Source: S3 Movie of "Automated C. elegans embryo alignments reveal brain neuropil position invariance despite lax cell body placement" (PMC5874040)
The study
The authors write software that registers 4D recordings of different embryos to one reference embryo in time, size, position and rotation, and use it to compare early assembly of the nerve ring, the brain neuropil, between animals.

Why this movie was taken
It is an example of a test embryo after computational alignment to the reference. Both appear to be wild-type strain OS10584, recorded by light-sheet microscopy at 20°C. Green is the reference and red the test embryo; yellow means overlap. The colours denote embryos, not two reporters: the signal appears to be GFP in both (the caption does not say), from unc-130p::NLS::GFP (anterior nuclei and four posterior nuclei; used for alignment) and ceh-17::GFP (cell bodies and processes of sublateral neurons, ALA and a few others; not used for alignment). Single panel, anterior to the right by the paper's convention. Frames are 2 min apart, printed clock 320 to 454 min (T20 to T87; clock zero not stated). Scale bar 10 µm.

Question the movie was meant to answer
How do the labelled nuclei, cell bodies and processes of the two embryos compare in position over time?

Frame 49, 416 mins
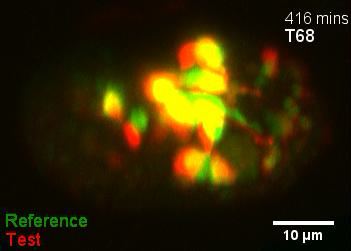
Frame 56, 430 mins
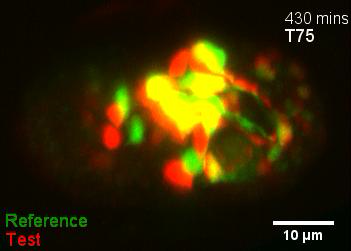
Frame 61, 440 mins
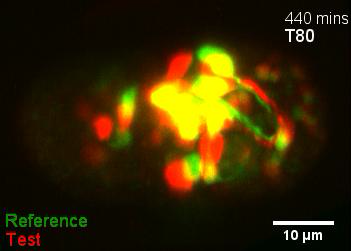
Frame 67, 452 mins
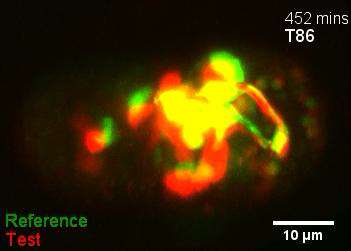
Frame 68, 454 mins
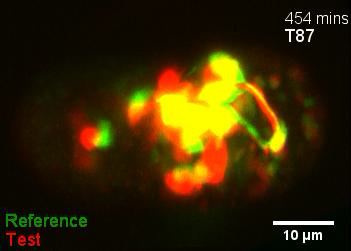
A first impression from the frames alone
The two forward processes close into a loop that may be the nerve ring seen obliquely, with the bright anterior body as its meeting point or as ALA. Seen: one process appears on one side from about 410 min and a second on the other side from 416-426 min. They converge on one body that brightens strongly in both embryos, and by 440-454 min they enclose a dark space. Established: sublateral axons grow around the pharynx early and meet on the far side of the ring, and ALA is a single unpaired ceh-17 neuron near the ring. Inference: the processes may be left and right axons meeting and the bright spot their junction or ALA, rather than dendrites or axons ending on an unrelated anterior cell. This would place the ring in front of the central mass, not inside it as the notes assumed. Dendrites attached at the head tip remain possible.

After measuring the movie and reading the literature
Worm brain ring closes beside the ALA neuron
In both embryos overlaid in this movie, two nerve bundles grow forward in the head and close into a tilted loop beside one brightening cell; the source paper already labels this loop as the nerve ring and the cell as the ALA neuron.

The tests that would settle this from pixels alone, an end-on 3D view with a pharynx marker and single-cell labels, cannot be run on these projections. The nuclear channel is too crowded to show whether the bright body has a nucleus. The identification below therefore rests on the authors' own labels, to which the movie adds shape and timing in two embryos.

What is seen: in 2 of 2 embryos, two thin processes leave the central mass of sublateral cell bodies, run forward, and by about 436-446 min close on one bright body, leaving a dark space between them. The body rises from 72 to 254 grey levels in the reference and from 101 to 253 in the test embryo between 416 and 448 min, while labelled blobs in front of it stay flat. It saturates late, so the rise is a lower limit. At 414-418 min a separate diffuse body is already visible in both embryos, with a dark gap to the approaching arm. It is therefore unlikely to be only overlapping axon tips. The loop is also in S1 before rotation correction, so alignment did not make it. S1 and S2 show the same reference animal and add no independent embryo.

What it is: Fig 6A labels this loop NR and this body ALA; Fig 1A and the segmentation in Fig 4B do the same. The authors traced and plane-fitted rings in 30 aligned embryos and place ALA at the dorsal apex, near where the two arms cross. They suggest that it may define the dorsal meeting point of the left and right bundles. The reader's inference is thus correct, and both of its options hold in part: the body is ALA and the arms meet beside it. Whether ALA guides the axons is untested here and only a suggestion there.

What went against a fuller reading: the impression that one arm leads is not robust. It shows at one column in the reference, but in the test embryo and in S1 both arms appear together at another column, and the view is a tilted projection. My tip tracker failed its control, and the red body track before 416 min may include the lower arm's tip. ALA's own neurites, known to enter the ring, could form part of the loop, since both cell types carry the same GFP.

The nearest paper is the source itself; related work shows other axons meeting at the dorsal midline. The finding is real, correctly read, and already published. Nothing is left as new.

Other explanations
1) Dendrites anchored at the head tip, about 2%: in the projection at least one labelled blob lies in front of the body at every time sampled in both embryos, and the authors traced the loop as NR; not tested with a dendrite-tip marker here. 2) Bright spot is only overlapping axon tips, about 2%: the body is a separate diffuse object before arm contact in 2 of 2 embryos; against this, the lower arm's tip is itself bright in the test embryo and close to the body. 3) ALA's own neurites, which run into the ring in the known anatomy, form part of the loop near the body, about 30% as a contribution and compatible with the main reading; same GFP, so not testable. 4) Alignment artefact, under 1%: the loop is in S1 before rotation correction.

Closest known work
Nearest: PMC5874040 (opened, source): same embryo, loop, cell and inference; nothing of the finding is left as new. PMC8843091 (opened, passages): AIB axons circle the ring from both sides and meet at the dorsal midline; different neuron. PMC4764590 (opened, passages): ALA is a single dorsal head neuron with two neurites into the ring, tracked after twitching. PMC5253673 (opened, passages): single embryonic axons entering the ring; other neurons. PMC10628440 (opened; passages returned held nothing specific).

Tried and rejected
ALA nucleus in mCherry projections: too crowded to decide. Automatic arm-tip tracking: failed its early-frame control. Left-right lag: not consistent across columns and views. Tip pile-up instead of a cell: disfavoured by the body being visible before contact in 2 of 2 embryos. General brightening: rejected by flat anterior blobs.

